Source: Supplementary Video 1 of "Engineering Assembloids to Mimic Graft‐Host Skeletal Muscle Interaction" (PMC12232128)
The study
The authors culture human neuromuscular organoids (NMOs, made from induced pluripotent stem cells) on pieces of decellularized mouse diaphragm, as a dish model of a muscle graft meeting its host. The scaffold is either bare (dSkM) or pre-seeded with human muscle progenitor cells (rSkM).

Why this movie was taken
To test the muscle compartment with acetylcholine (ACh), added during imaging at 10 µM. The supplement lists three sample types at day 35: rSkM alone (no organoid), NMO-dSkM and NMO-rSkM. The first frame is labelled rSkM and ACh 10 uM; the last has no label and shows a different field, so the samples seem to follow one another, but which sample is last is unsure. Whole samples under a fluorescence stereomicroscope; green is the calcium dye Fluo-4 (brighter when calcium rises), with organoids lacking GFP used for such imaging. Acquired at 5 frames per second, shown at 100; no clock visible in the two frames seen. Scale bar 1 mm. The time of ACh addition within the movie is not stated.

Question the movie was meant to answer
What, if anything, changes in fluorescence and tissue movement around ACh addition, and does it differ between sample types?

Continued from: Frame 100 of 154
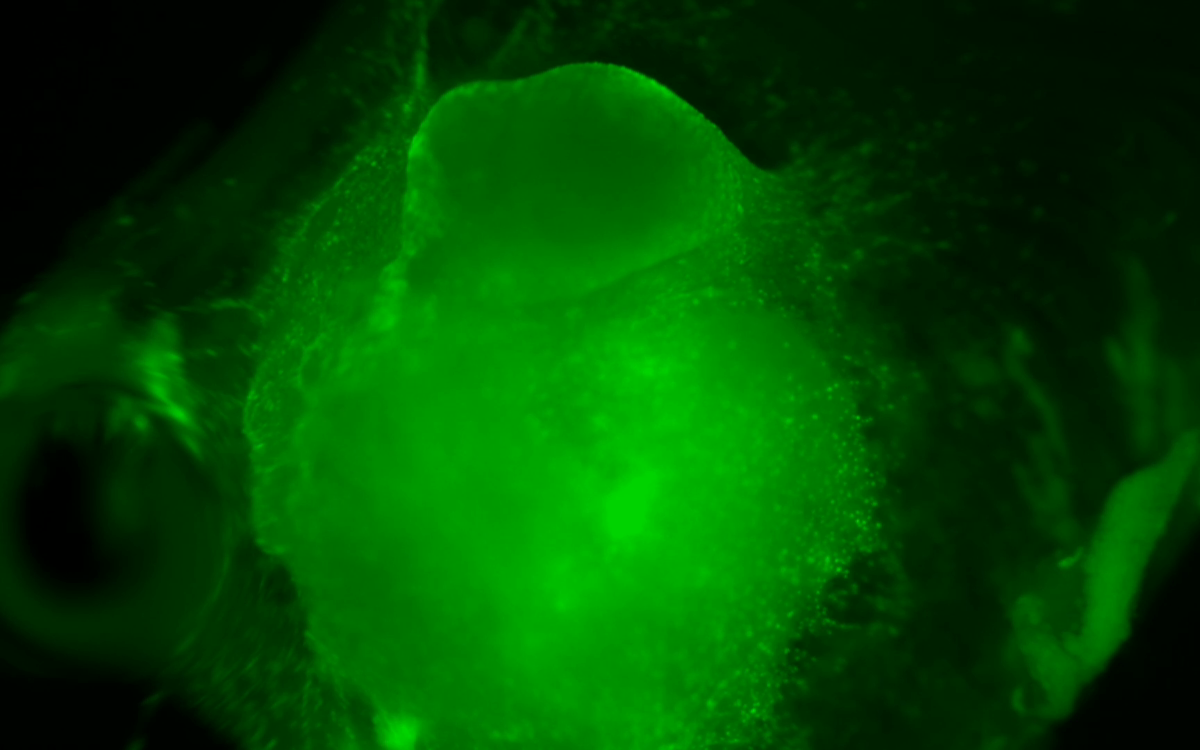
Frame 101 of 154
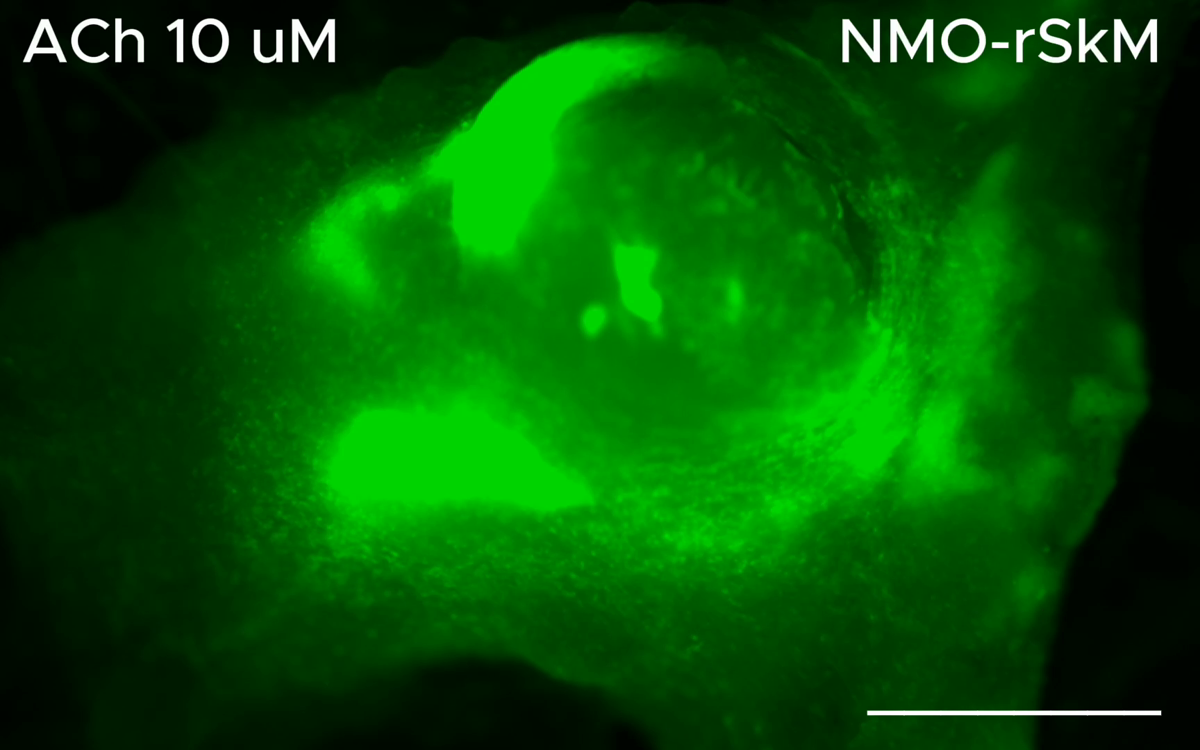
The tissue is now the full graft-host assembloid, so the jump in Fluo-4 reflects a new sample rather than calcium release. A neuromuscular organoid sits on diaphragm matrix pre-seeded with human muscle progenitors, so ACh could act on muscle cells of either origin, as well as on cholinoceptive neurons.

Fine, parallel strands curve around the organoid's right and lower margin and merge into a belt of crowded small cells on the scaffold. Cells at the interface have probably aligned along the organoid's rim, perhaps guided by tension or by the curved boundary. They could be seeded myotubes, organoid-derived muscle or neurites with glia, and Fluo-4 cannot tell these apart.

Several masses, including those at the organoid's upper left and below it, are so bright that the signal is clipped. They may be thick or dye-loaded tissue, or hold raised calcium, but further rises there would be hidden. The ACh caption is already present, but it does not establish when the drug reached the cells, so this is only a provisional baseline.

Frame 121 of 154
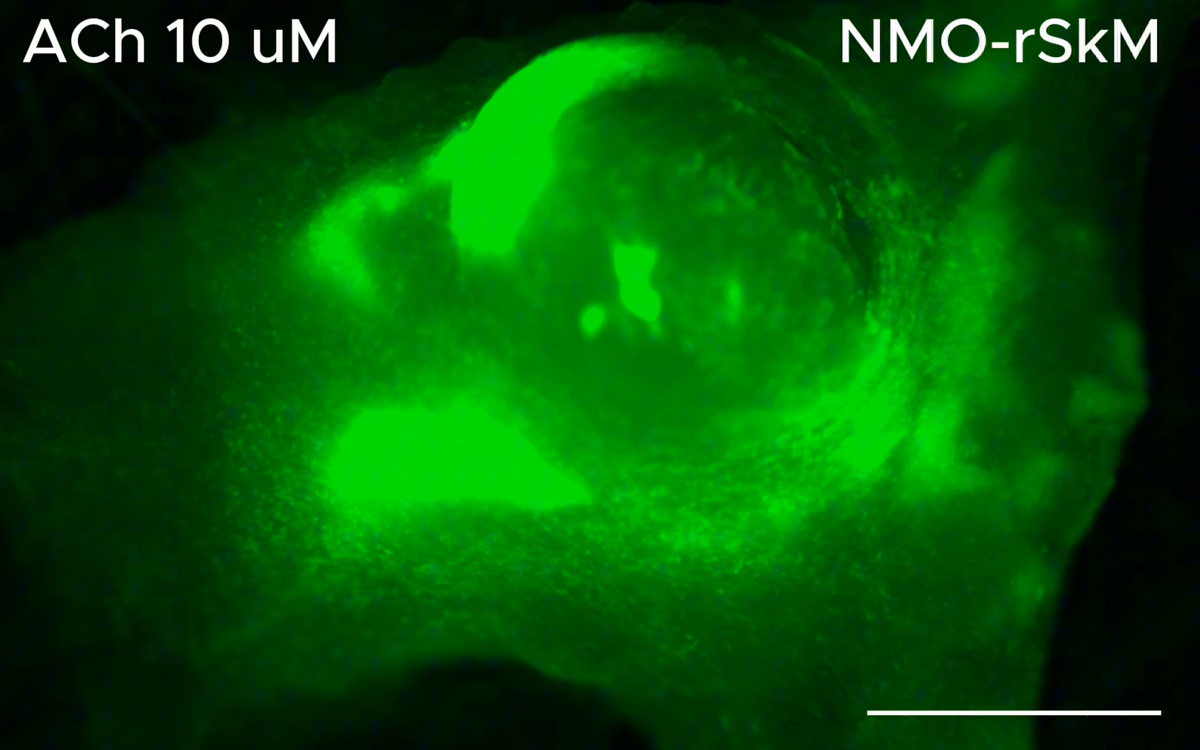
The pre-seeded scaffold beside the organoid raises its calcium and contracts. The assembloid is still for the first 1.4 s (at the stated acquisition rate). Then, within one frame, Fluo-4 steps up across the scaffold to the lower left of the large bright mass, and it keeps climbing, to about 10% above rest by now, while spreading up the left side of the mass. A loose particle drifts past on that side at the same moment, so solution is moving there, which fits ACh arriving from that direction.

Movement starts together with the calcium rise. The belt of small cells below the mass slides about 25 µm toward the activated zone, and the scaffold on the far side moves roughly 14 µm to meet it. Opposed movement toward one place is what shortening muscle does, and a focus change or drift of the whole sample would not produce it. Some of these cells therefore probably have receptors, coupled calcium stores and working sarcomeres. ACh contracts engineered human muscle at this dose in other work (PMC6516829).

Seeded myotubes are the likeliest responders, since the active zone is scaffold, but organoid-derived muscle that migrated out cannot be excluded. The organoid's own dome and the strands on its far rim show no rise, and the clipped masses could hide theirs. No recurring flashes suggest motor neurons driving the muscle.

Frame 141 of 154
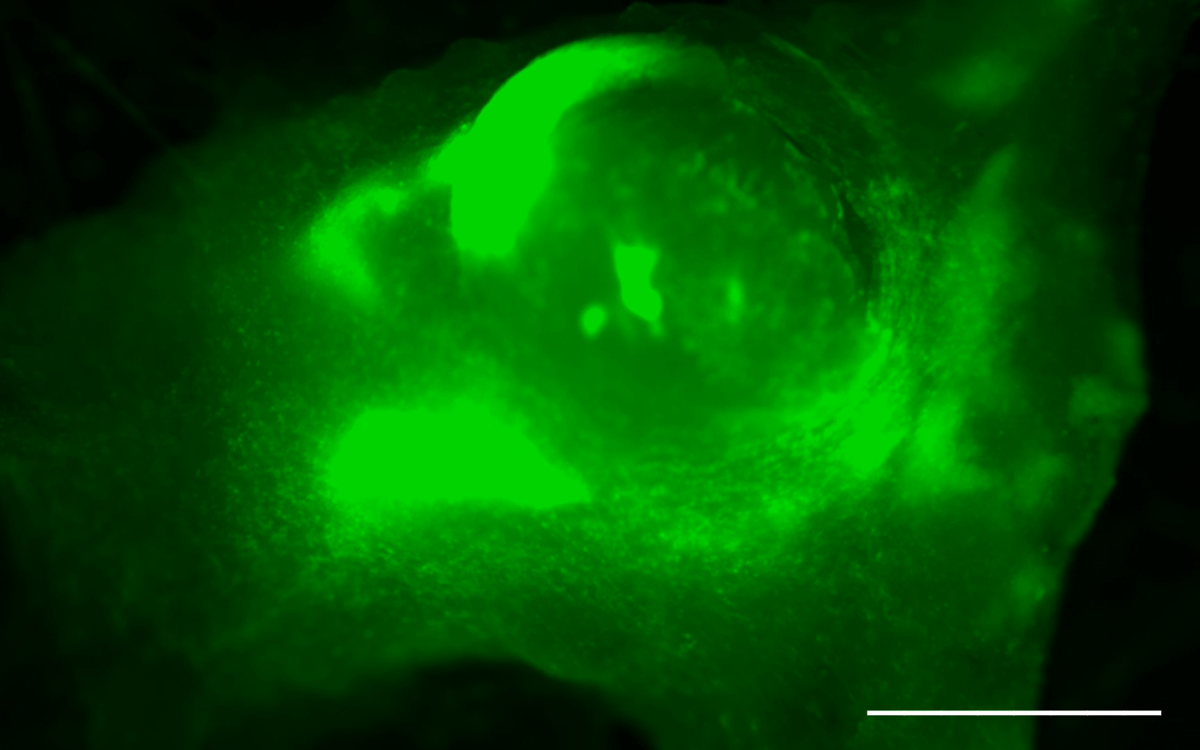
The assembloid's contraction reaches its peak and begins to relax as the calcium response passes its maximum. The lower-left scaffold is brightest early in this interval, near 10% above rest, and then clears to about 6%. Activity meanwhile reaches the tissue between the bright masses, several tenths of a millimetre away, which brightens later and holds. A slow spread from the first site could be ACh diffusing into further cells, or cells exciting their neighbours; the movie does not separate these.

Movement follows calcium with a delay. The belt below the large mass is pulled furthest, about 42 µm, roughly 1 s after the lower-left calcium peak, and the scaffold opposite comes about 19 µm toward it. Between these two regions, about 1.2 mm apart, the tissue shortens by some 5%. Both then start to return, more slowly than they moved in. This is a sustained contracture rather than a twitch, as expected if ACh lingers and calcium falls slowly, with the stretched scaffold probably helping to pull the tissue back.

The organoid's dome moves only a few micrometres and shows no calcium rise, so it seems to be a passive load beside the active sheet, although the clipped masses could hide responses. No repeated contraction suggests rhythmic drive from motor neurons.

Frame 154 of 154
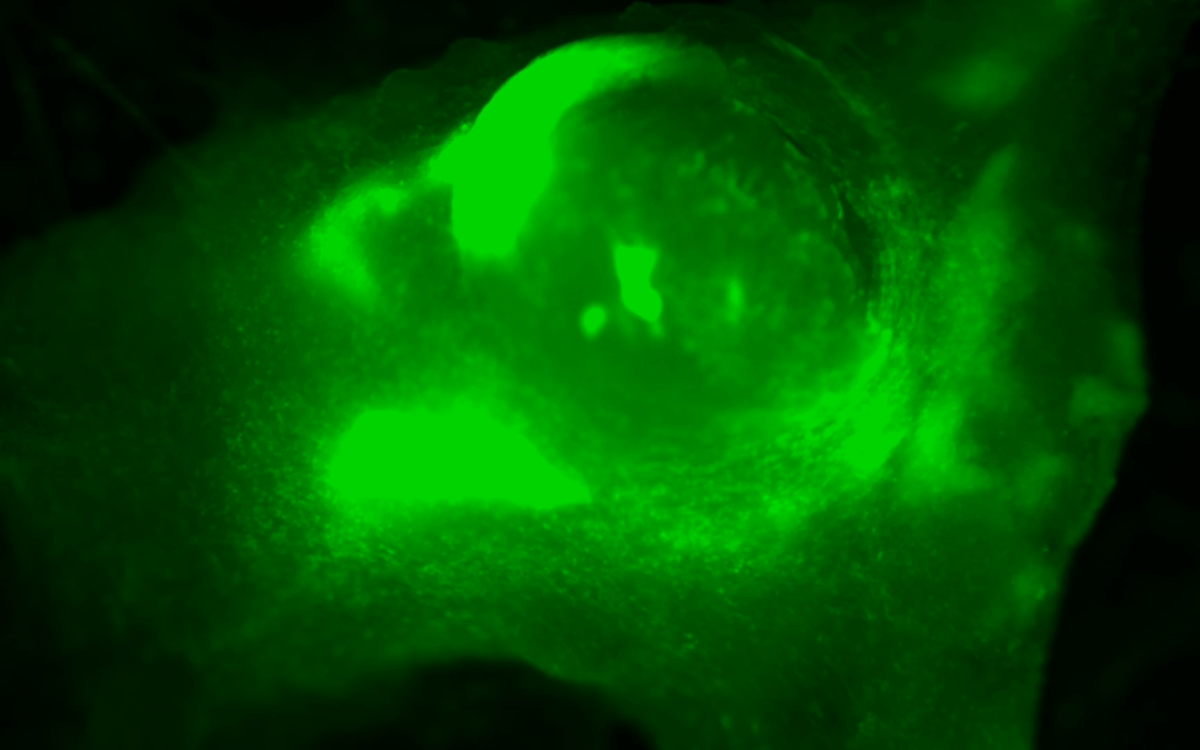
The assembloid keeps relaxing: in its last 2.6 s at the stated acquisition rate, Fluo-4 in the lower-left scaffold falls to about 4% above rest, and the belt below the large mass slides back, though it still lies about 29 µm from where it began. Calcium and tension decline together, without a second contraction, so the movie ends before recovery is complete.

Across the movie, all three samples show calcium rises, but only NMO-rSkM shows clear tissue contraction. In rSkM, aligned cells flare strongly and a slower rise follows across the sheet, yet the sheet moves only a few micrometres. NMO-dSkM shows a local rise at the lobe crease, rim and matrix cells, with a slight shift of the fanning cells. In NMO-rSkM the visible calcium rise is modest but broad, and the scaffold shortens. The organoid may help the seeded muscle mature or add muscle of its own; alternatively, this piece may simply be more loosely held and easier to move.

Each condition has one example, tethering is unknown and clipped masses may hide larger rises. The calcium signals probably begin at nicotinic receptors, and no recurring activity points to motor neurons.

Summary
ACh can open nicotinic receptors on muscle cells, depolarize them and release stored calcium that drives contraction; Fluo-4 reports only the calcium step. At the stated 5 frames per second, the times below are minimums, because the video may skip acquired frames.

Rebuilt muscle without an organoid (rSkM, frames 1-48) stayed quiet for about 1.6 s. Around 1.8 s (frame 10), sparse elongated cells, probably myotubes, raised calcium almost together across the sheet. By 5.8 s (frame 30) they were dimming while many small cells brightened slowly; the decline continued to about 9.4 s. The sheet moved only a few micrometres.

The organoid on bare scaffold (NMO-dSkM, frames 49-100) responded from frame 53, first at the crease beside its smooth lobe, then in cells entering the matrix, then along the lobe's rim. These areas cleared slowly to the end of the sample.

The organoid on pre-seeded muscle (NMO-rSkM, frames 101-154) was still for 1.4 s. From frame 109, calcium rose in the scaffold to its lower left and spread, and the tissue contracted. The pull peaked near frame 130 at about 42 µm and had partly relaxed by frame 154.

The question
Yes, both fluorescence and movement change, and the samples differ. In rSkM, fluorescence rises abruptly at frame 10, by 30 to 40% in the strongest cells, spreads by frame 30 and decays through frame 48, with almost no movement. NMO-dSkM shows a local rise of up to about 10%, with the fanning cells shifting a few micrometres. NMO-rSkM shows a broad rise of about 10% from frame 109, peaking near frame 124, and tissue on opposite sides of the active zone converges, shortening it by some 5%.

The cause is less certain. Captions do not prove when ACh reached the cells, no vehicle control appears, and each condition has one example. In the same paper's other movies, however, a further NMO-rSkM sample also shifts on ACh, about ten times further than it does after BTX treatment, which supports a real, blockable contraction. Clipped masses may hide larger calcium rises, and differences in how firmly each scaffold is held could change how much it moves.

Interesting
First, rSkM responds in two phases: aligned strands quickly, small cells slowly (frames 10-48). These could be mature myotubes and less differentiated cells using different calcium routes, or ACh penetrating unevenly. I am fairly sure of the two phases, not of the cause. Test with tubocurarine, atropine, calcium-free medium and ryanodine, then stain the same cells for myosin heavy chain and PAX7.

Second, the strongest calcium flares (rSkM) and the largest movement (NMO-rSkM) occur in different samples. Organoid signals may mature the sarcomeres of the seeded muscle, many weakly activated cells may pull together, or rSkM may be held too tightly to shorten. The mismatch is clear; the reason is a guess. Test with force measurement under fixed tethering, sarcomeric actinin stains, and rSkM grown in organoid-conditioned medium.

Third, in NMO-rSkM both calcium and pull begin in the scaffold, not in the organoid's dome (frames 109-130). Seeded muscle may do the work, organoid-derived muscle may have moved out, or ACh may simply have reached that side first. Confidence in the location is high, in the cell identity low. Test with lineage-labelled progenitors, ACh delivered from the other side, and light-sheet calcium imaging to see into the clipped masses.

